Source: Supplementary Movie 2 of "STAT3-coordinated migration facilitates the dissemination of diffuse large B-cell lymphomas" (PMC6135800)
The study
The authors ask how DLBCL cells move and spread, using human cell lines in collagen gels, mouse xenografts and patient samples.

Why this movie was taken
It compares sublines made from one human DLBCL line, HT. Tumorigenic HT-1 cells were injected into the spleens of SCID/beige mice; cells were later recovered from the spleen (primary site, "S" sublines) and from disseminated sites (lymph nodes, "L" sublines) and grown as pairs. Cells were suspended overnight in 1.5 mg/ml 3D collagen and filmed without drug treatment. The images are greyscale transmitted light, with no fluorescent marker described. Title cards name each pair; HT-S1 and HT-L1 come first, and the last frame shows S2 (left) and L2 (right). The caption also lists HT-Sx and HT-Lx, but whether they appear in this file is uncertain. Per the methods, one image every 5 min for 6 h (73 frames); the printed clock reads 06:00 at the end. Scale bar 50 µm. Cells can leave the focal plane; vertical movement was not measured.

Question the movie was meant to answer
How do cells of each subline behave in collagen over 6 h, and do the paired S and L sublines differ?

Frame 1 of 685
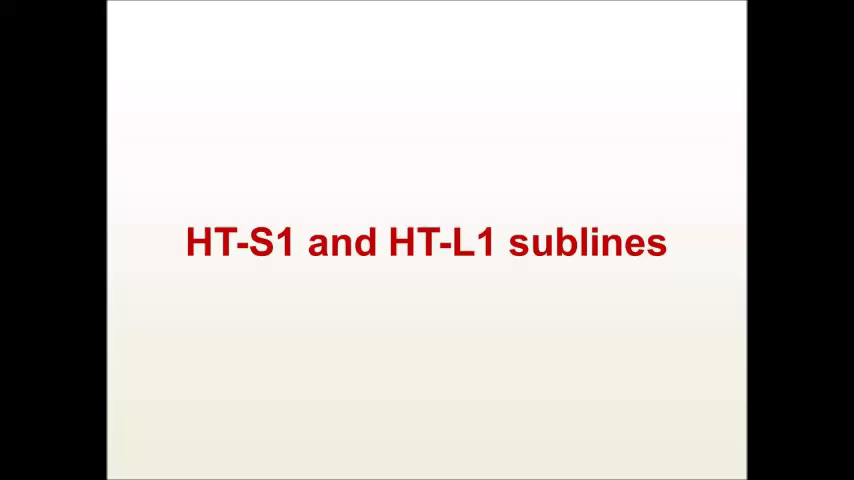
The system is a human B-cell lymphoma living inside a mesh of collagen I fibres, which stands in for the tissue a lymphoma cell must cross to spread. Normal B cells patrol lymphoid organs, and leukocytes in general cross such meshes in an amoeboid way: Rho–ROCK signalling drives myosin II to contract the actin cortex, actin polymerisation or pressure-driven blebs push the front out, and the soft cell squeezes through pores with little adhesion and little need to digest the matrix. DLBCL cells probably inherit this machinery, but how actively each subline uses it is what the film must show.

HT-S1 and HT-L1 share one parent, HT-1, and differ in where they were recovered in the mouse: the spleen where cells were injected, or a disseminated site. If spreading selected for a heritable motile trait, L1 cells should deform or travel more than S1 cells in the same gel, without drug. If they match, homing, survival or growth at the distant site may matter more, or both sublines may already be motile.

No cells are shown yet; this title card only names the first pair, so their shape, viability and movement at the start remain unknown.

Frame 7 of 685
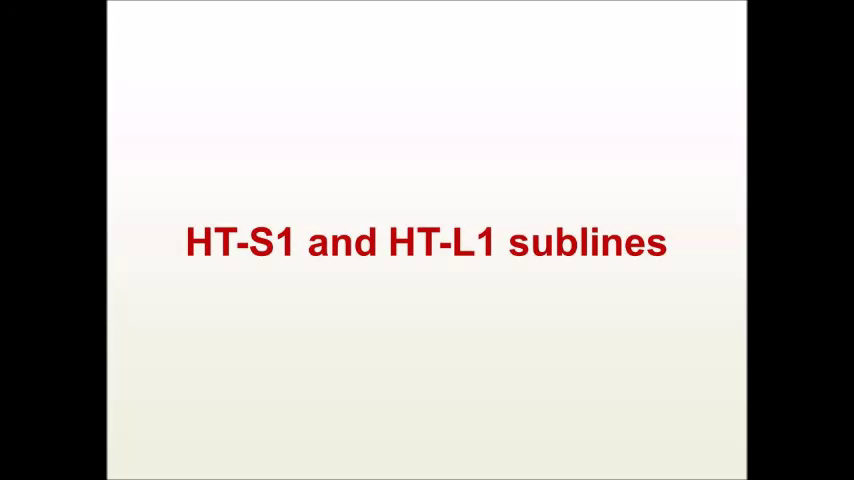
The HT-S1 and HT-L1 cells have still not come into view: the title card is unchanged, so no biological time has passed and nothing here bears yet on whether the two sublines differ.

One point about their state is worth holding for the first cell images. These cells sat in the collagen overnight before filming, so the opening view should show lymphoma cells already settled in the matrix rather than freshly embedded and rounded by handling. If some are elongated or carry protrusions at time zero, that would suggest they polarise on their own, without an added drug or an imposed chemokine gradient that the background mentions. Round cells would be harder to read, since a resting, a dividing and a dying lymphoma cell can all look round, and only their later behaviour would separate them.

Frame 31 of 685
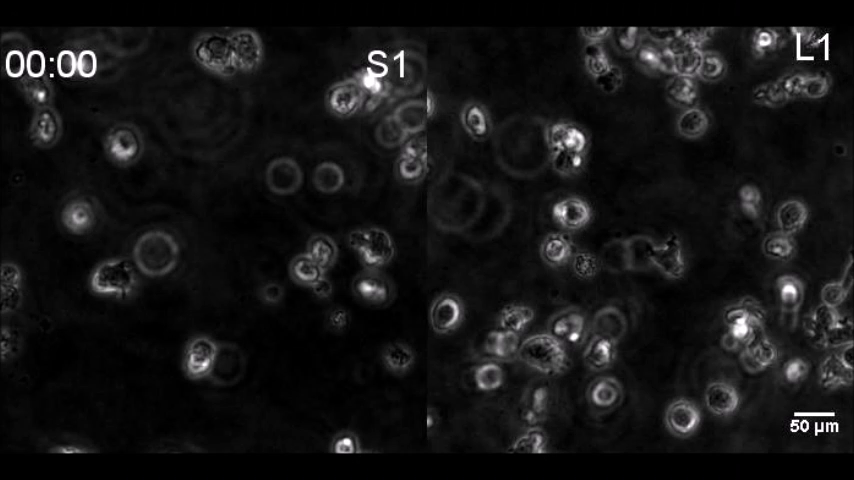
Both sublines enter the film already mixed in shape, so after a night in collagen neither population is uniformly rounded. In S1, most cells are round or oval, but a few have lobed, uneven outlines. L1 has many round cells too, along with a ragged, angular cell and, at the edge of the field, a rounded body next to a thin process. Such shapes fit an actomyosin cortex that is pushing out or contracting unevenly, with no chemokine gradient described, but one time point cannot separate living protrusions from fixed deformation, touching neighbours or dying cells. The small, dark, granular bodies in both gels could be dying cells or debris; lasting immobility would support that.

The L1 field is more crowded and has more clusters, which may reflect seeding, adhesion or incomplete separation after division. It could also constrain or push cells, so density complicates the comparison. Faint, wide rings are cells above or below focus. Motility is still untested at 00:00.

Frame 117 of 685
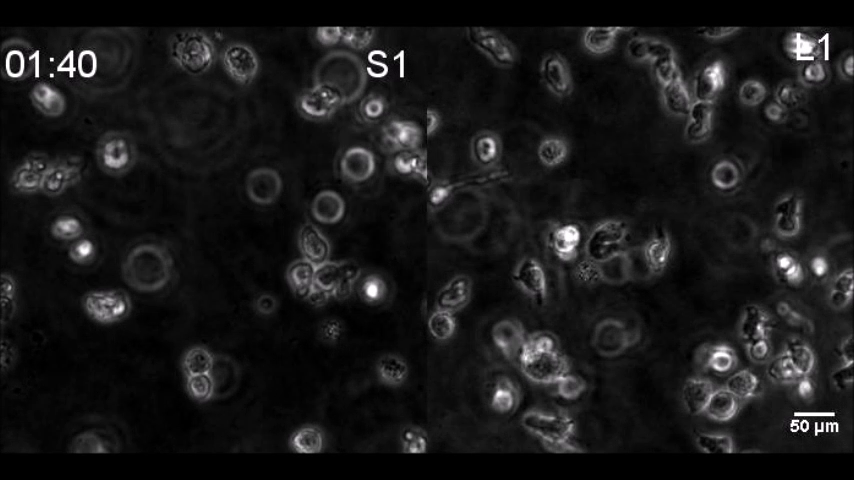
L1 lymphoma cells are crawling through the collagen with no drug added, and many remodel their outline within about 15 minutes. In mid-field, ragged cells turn crescent-shaped, elongate with narrow tips and branch, while a granular body beside them stays put, so the gel is not carrying them along. This settles the earlier doubt: much of the irregular shape is living deformation. The granular body's stillness supports a dead or dying cell. One ragged cell, if it is the same one throughout, wanders tens of µm and returns near its start, so motility need not mean directed travel.

S1 cells also deform and some relocate, including a cluster newly present at the left edge, but more stay near their starting sites, often round. One S1 cell is ragged and slowly shifting at first, becomes a smooth sphere from about 00:55 to 01:30, then widens with a bubbling edge by 01:40, as a cell going through division would. Two touching bodies low in that field are stacked at 00:00 and lie side by side by 00:15 with no rounding first, so they are probably a pair that turned rather than daughters just born.

Cycles of cortical actomyosin contraction and protrusion probably drive the crawling, as in amoeboid leukocytes. L1 looks more active, though its crowding still complicates the comparison.

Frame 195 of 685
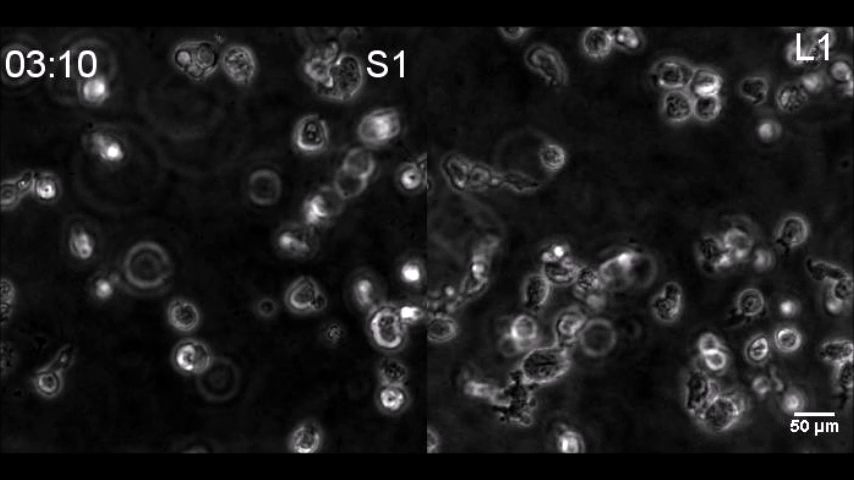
Both sublines divide as well as crawl, and division accounts for some of the strongest shape changes. In S1, the cell that had rounded and begun to bubble is cleaved around 01:50; by 01:55 two ragged daughters lie apart, joined by a thin thread that remains until about 02:10–02:20. They then crawl off in different directions, each by roughly 90–110 µm by 03:10. One ends tapered, its narrow rear pointing back along its path like the contractile uropod of a leukocyte, although its early thread was a bridge to its sister.

In L1, a tapered cell rounds up by about 02:15 and at 02:40 shows a thin dark bar across its middle, most likely chromosomes lined up at metaphase. By 03:05 it has dark material in both halves, and at 03:10 its outline is violently ragged, as when the cortex blebs during cytokinesis.

Contacts also change. The mid-field S1 cluster loosens, leaving one cell near its centre, while the upper L1 chain gathers into four rounded, touching cells. Granular bodies and some out-of-focus round cells hold position, which argues against gel drift.

Actomyosin probably serves both jobs: even tension to round the cell and a ring to split it, then polarised contraction for travel. A round, still cell may thus be mitotic. S1 daughters migrate too, so disseminated origin has not created motility from nothing.

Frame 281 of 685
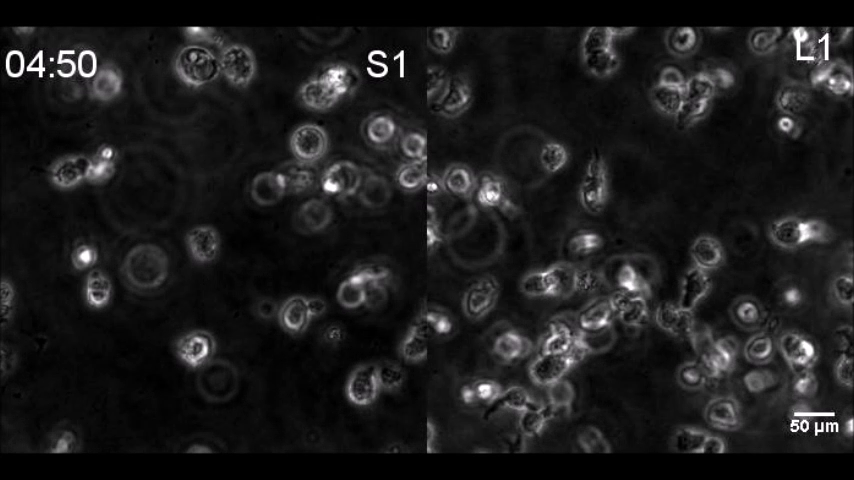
Both sublines keep crawling, and some cells now hold a heading for over an hour. An elongated L1 cell from the top of the field travels about 165 µm in 100 minutes, passing a round granular body that does not move, and ends tapered with its thin end trailing along its path. Such a front–rear axis probably reflects protrusion at one end and myosin contraction at the other. One of the two S1 sisters, now in mid-field, covers roughly 90 µm but pauses for about half an hour on the way and stays rounder, so a recently divided cell can migrate well.

The L1 division finishes: the ragged mass resolves by about 03:40 into two small bodies with processes, which lie about 40 µm apart by 04:35. These daughters have not travelled far from one another, unlike the S1 pair.

Contacts are brief. Several S1 cells converge on a stationary granular body, pack into a compact clump by 04:35, then leave one cell beside it 15 minutes later. That could be attraction, weak adhesion or chance. The four rounded L1 cells become ragged but stay grouped.

L1 shapes remain more irregular, yet the S1 migration is substantial, so any difference looks like one of degree.

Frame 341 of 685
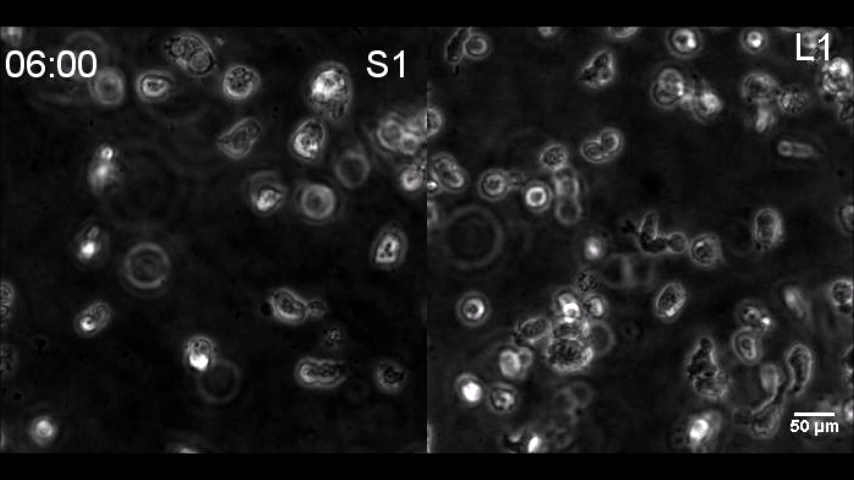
By the end of the six hours, lymphoma cells in both sublines are still migrating and reshaping, so their motility has not run down. The mid-field S1 sister covers about 100 µm in these 70 minutes, and a lower S1 cell, if it is the same one, turns branched, rounds up, then elongates. S1 cells can therefore use the irregular shapes more obvious in L1.

At the top of the L1 field, a cell crawls off its neighbour from about 04:55, drawing out a thread that reaches roughly 60 µm by 05:10 and is gone by 05:15. It then becomes linked to a different cell by a beaded strand at 05:25–05:35. The first thread could be a late division bridge, but the second link suggests that cells also stick and pull tethers between unrelated neighbours. The lower L1 daughters come back into contact by 05:00. Elsewhere, a ragged L1 cell moves about 75 µm from beside the stationary granular body to a round neighbour, by guidance or by chance along an open path. The upper group of four breaks up, while the lower clump persists.

Protrusion and cortical contraction probably drive both sublines. L1 looks more ragged, but its crowding and the lack of reliable long cell tracks leave any speed difference unproven.

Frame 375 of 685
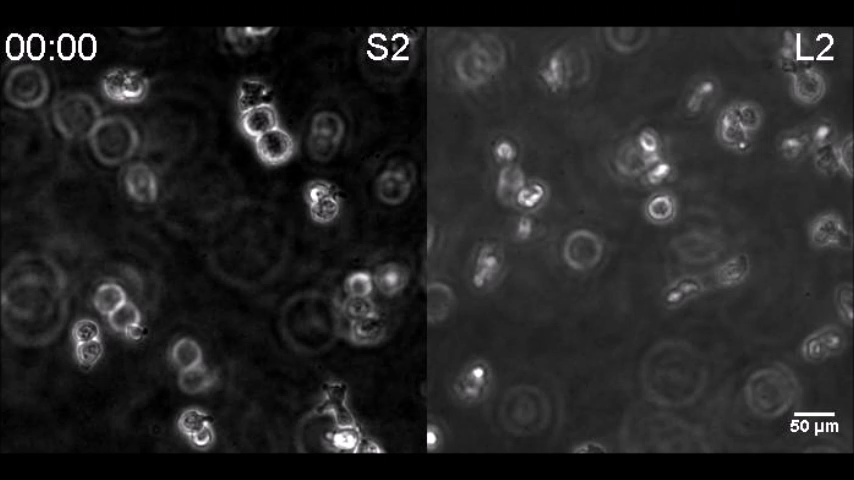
The film now restarts with a second pair, HT-S2 and HT-L2, so these are different cells at time zero and nothing here continues the S1 and L1 tracks. Again neither lymphoma population is uniformly round after its night in collagen. S2 has many touching doublets and a short chain of two round cells capped by a ragged, angular one. Near the bottom of its field, a cell extends a forked process. Irregular, probably protrusive shapes therefore also occur in a spleen-derived subline, which weakens any simple link between ragged outline and disseminated origin.

L2 has round cells, lobed groups and several narrow, elongated bodies, two of them close together in mid-field. The S2 doublets could be daughters from overnight division, weakly adherent neighbours or overlapping cells; later separation would show that such contacts are temporary.

L2 is less crowded than L1 was, so density should confound this pair less, though many cells lie out of focus. Motility is still untested here.

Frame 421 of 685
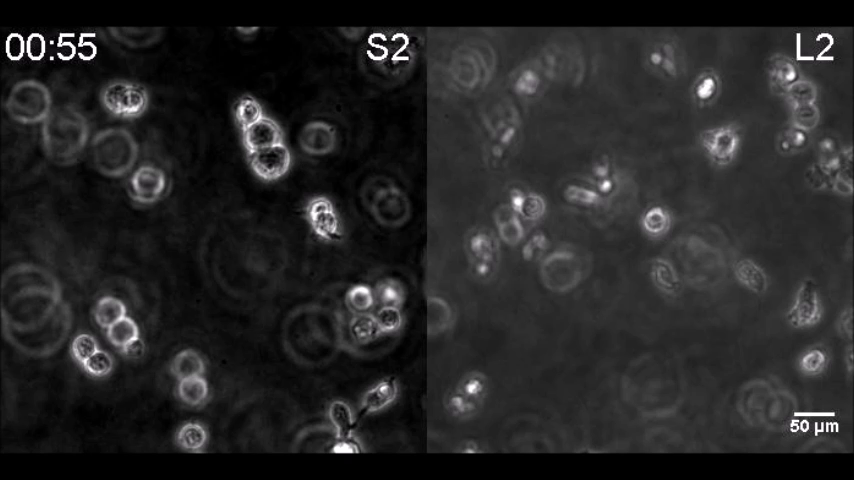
L2 cells are already crawling and reshaping widely, while many S2 cells stay in their starting groups during this first hour. In mid-field, L2 cells alternate between narrow, lobed and compact forms; some come up against a round cell around 00:15 and then separate, while that cell barely moves, which argues against gel drift. Near the right side, a ragged cell, if it is the same one, moves about 100 µm and ends broad in front, with its narrow end trailing.

S2 cells are not inert. The forked body stretches away on a thin stalk by 00:15, a second ragged body rises beside it at 00:25, and both fold back together; by 00:55 one is elongated, with a thin tail toward the other. Cells here stay tethered even as they protrude. The chain's ragged cap rounds up, and a nearby cell extends a process, then retracts it. Yet several doublets persist, and one pivots as a unit, favouring real contact over chance overlap, perhaps adhesion or recent division.

Both therefore probably have working protrusion and contraction, but fewer S2 cells turn it into travel so far. Focus changes make L2 identities uncertain.

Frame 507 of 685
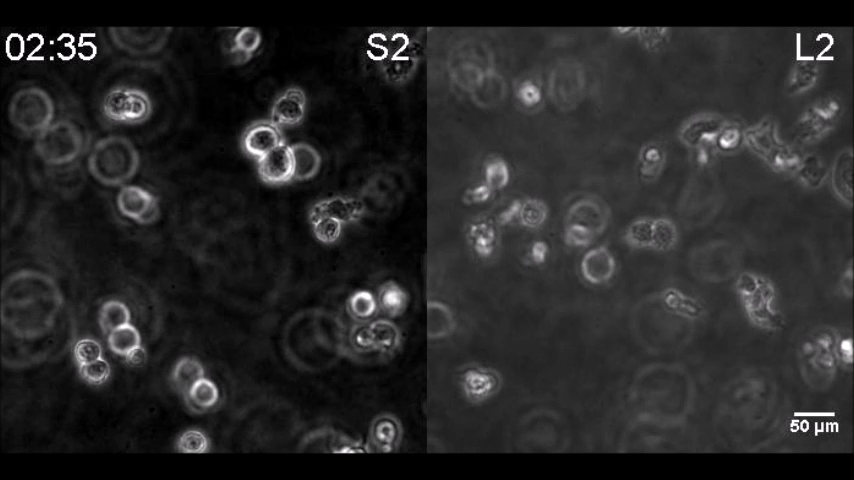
Over these 100 minutes L2 cells keep travelling and one of them divides, while S2 cells spend much of their shape change without going far. The round L2 cell that held its place in mid-field is mitotic: a dark bar, most likely its lined-up chromosomes, crosses it at 01:50; by 02:00 the cell is oval with a dark bar near each end, as the chromosomes part; a cleft and bubbling poles follow at 02:05–02:10, and two granular daughters lie side by side by 02:15. Even cortical tension rounds a cell for mitosis and a contracting ring then splits it, so its stillness just before reflected the cell cycle rather than a lack of motility. The tapered cell touching it from 01:10 to 01:35 had moved off, so it is not one of the pair.

The S2 chain's cap stretches, turns ragged, loses contact with the two round cells by about 02:00, touches them again near 02:30 and is still within a cell diameter or two at 02:35. Protrusion therefore works, but perhaps without sustained polarity or grip, and adhesion looks weak. The cell near the bottom loses its branches and settles into an oval. Most doublets persist, and some could be daughters from earlier divisions.

Upper-right L2 cells elongate and gather into a loose, ragged file, perhaps sharing an easy path. One interval still cannot establish a speed difference.

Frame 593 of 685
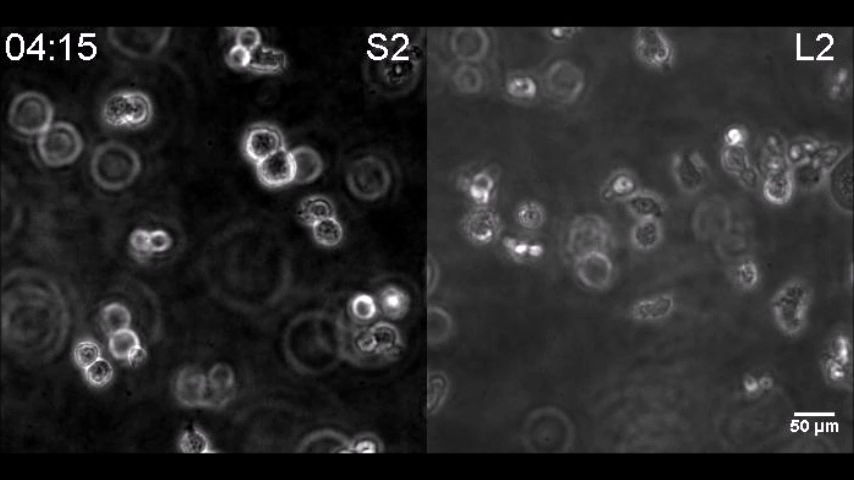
S2 cells can turn shape change into travel after all: the chain's cap, touching the round cells off and on until now, is clear of them by 02:50 and crawls some 60–70 µm, alternately elongated, oval and ragged, until it reaches rounded cells near the top by 04:15. It lingers for much of the first hour, so its motility is slow or intermittent rather than absent. The two round cells it left stay paired, so S2 behaviour differs even between neighbours.

Another S2 body shifts about 50 µm, but alternates between two-lobed and single outlines. Two attached cells tumbling through focus, or one cell squeezing through collagen pores, fits this better than one simple division.

L2 cells remain more widely mobile. The upper-right file repeatedly bunches, stretches and rearranges, and the lower-left cell moves toward the field edge. The L2 daughters stay smooth and side by side until about 03:25, then turn as a pair and become ragged and elongated without parting. Cortical protrusion has therefore resumed while something still holds them together, perhaps an uncut division bridge or adhesion. The sublines still appear to differ in degree.

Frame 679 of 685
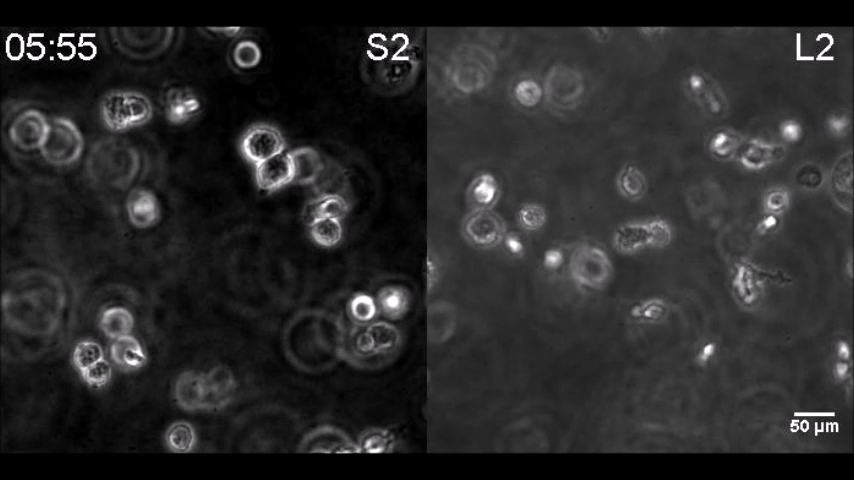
S2 cells are protruding actively to the end, but mostly without leaving their neighbours. In one mid-field doublet, the upper cell becomes ragged and sends out a process by 04:45, rounds up, separates from its partner by about 05:20, then is back at or near contact from 05:30. This contact is therefore reversible, and the pair may be held by weak adhesion or confined in one collagen pocket. The persistent S2 pair from the old chain stays joined, though its lower cell pushes out a brief pointed tip at 05:40. The two-lobed body usually looks single after 04:45 but shows two lobes again at 05:15, so rotation of an attached pair remains plausible.

L2 cells rearrange more widely. In the upper-right file, a body elongates away from another from about 04:55, leaving a thin neck between them that lasts until 05:15 before they bunch again; this could be a tether between neighbours or one cell stretched through a pore. A ragged cell below the file holds a long, thin process from 05:35 to 05:55. The L2 daughters crawl over each other, turn ragged and stretch into a dumbbell without parting, nearly four hours after dividing.

L2 appears to travel more than S2, a clearer contrast than S1–L1, but uncertain identities and focal drift limit how well its size can be measured.

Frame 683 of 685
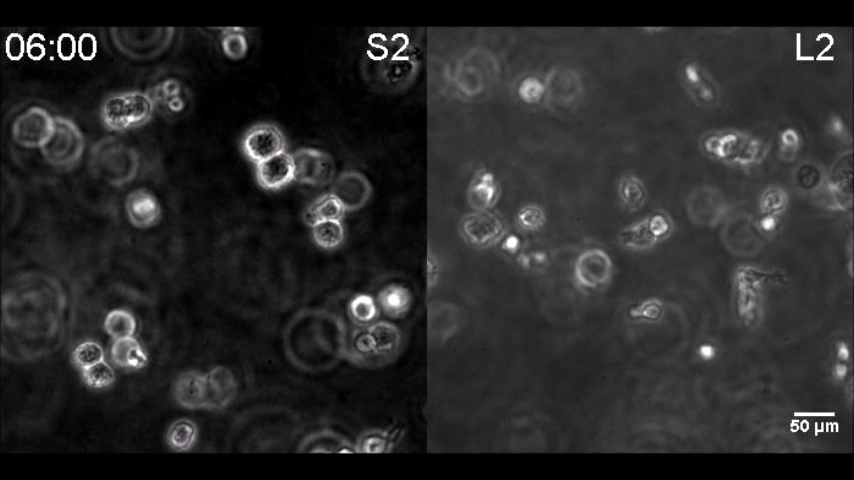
The lymphoma cells are still remodelling at six hours, so neither S2 nor L2 has become quiescent, and in these last five minutes L2 again changes more. The ragged L2 cell stretches its body from about 50 to 70 µm, roughly at right angles to the thin process. That process stays where it was, so it may be gripping a fibre, or may itself be a fibre or debris rather than the protrusion I assumed. The L2 daughters change from a dumbbell to a compact, round end joined to a ragged one, as if their cortices now act independently, and the upper-right file bunches again.

The S2 pairs stay in contact. The out-of-focus round cell beside the mid-field doublet, blurred five minutes earlier, shows as a clear ring again, so it has probably shifted in depth, which flat tracking would miss.

Overall, both spleen and disseminated sublines migrate. The S2 field keeps far more of its arrangement over half an hour than the L2 field does; S1 and L1 differ in the same direction but less, and L1's crowding could contribute. Dissemination may favour motility but does not create it. Replicate fields would be needed to test that.

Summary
Human lymphoma cells in collagen moved without added drug by repeatedly reshaping themselves, and some divided on the way. Amoeboid movement relies on low adhesion and strong actomyosin contraction, and in DLBCL lines including HT it has been tied to RhoA activity (PMC8508075). No molecules were imaged here. However, in the same study's film of another DLBCL line, SU-DHL-5, cells given the ROCK inhibitor H1152 almost froze (30-minute image similarity 0.91, against 0.52 with DMSO), so ROCK-driven contraction probably powers these sublines too.

At 00:00 both S1 and L1 already contained round and irregular cells. By 01:40 L1 cells were crescent-shaped, narrow or branched. During the six hours cells in both sublines travelled 100 µm or more by the printed scale bar, some with a tapered rear. Groups formed and dispersed while granular bodies stayed put, arguing against gel drift. An S1 cell rounded up from 00:55, split by 01:55, and its daughters crawled apart. An L1 cell rounded by 02:15, showed a probable metaphase plate at 02:40 and divided around 03:05–03:40.

In the second pair, L2 cells moved and reshaped widely within the first hour. Many S2 cells stayed in doublets, although one left its chain by 02:50 and crawled 60–70 µm by 04:15. An L2 cell divided at 02:00–02:15 after showing a probable metaphase plate at 01:50. At 06:00 L2 cells were still changing shape, while several S2 pairs remained joined.

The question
The movie answers partly. All four filmed sublines contain cells that deform and migrate, so motility is not confined to lines recovered from disseminated sites. Over 30 minutes the S2 field keeps most of its arrangement (image similarity 0.75) while L2 does not (0.43), and S2 pairs often persist (frames 421–683). S1 (0.50) and L1 (0.39) differ in the same direction but less, and L1 is more crowded; short tracks of in-focus cells give nearly equal 30-minute displacements for S1 and L1 (medians about 9 µm each) but about 6 µm for S2 and 10 µm for L2. This fits selection for motility during spread but does not establish it: each subline is shown in one field, long tracks are unreliable, and vertical movement is unmeasured. In-focus round cells measure roughly 30–45 µm by the printed bar, large for lymphoma cells, so absolute distances may be overstated; comparisons within this film are safer. HT-Sx and HT-Lx do not appear in this file.

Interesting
First, S2 cells often remain paired while still protruding, and one doublet separated about 05:20 and was back near contact by 05:30. Weak adhesion, recent division or a shared collagen pocket could restrain travel. Persistence is clear, its cause is not. Label the collagen and cell lineages, and block candidate adhesion molecules.

Second, daughters behave differently after division. The S1 sisters lost their visible thread within about 25 minutes and each travelled tens of µm; the L1 sisters moved about 40 µm apart and touched again; the L2 sisters stayed together for nearly four hours, though both became ragged and active. The divisions are well supported; with one clear case per subline, any link to subline is not, and I saw no clear division in S2. Pulling may help daughters part: in human fibroblasts, mechanical force can complete abscission (PMC5823655). Image labelled chromatin, membrane and midbody, then cut the midbody by laser to see whether the L2 daughters separate.

Third, individual cells switch among round, elongated and branched states, and some pause before moving on. Some round or ragged phases are mitosis, so they must be removed before judging motility. Beyond that, travel may depend on how long polarity lasts as well as on speed. Switching is well supported; this link is a guess. Track cells in 3D with actin and myosin reporters, and test whether polarity duration predicts displacement.

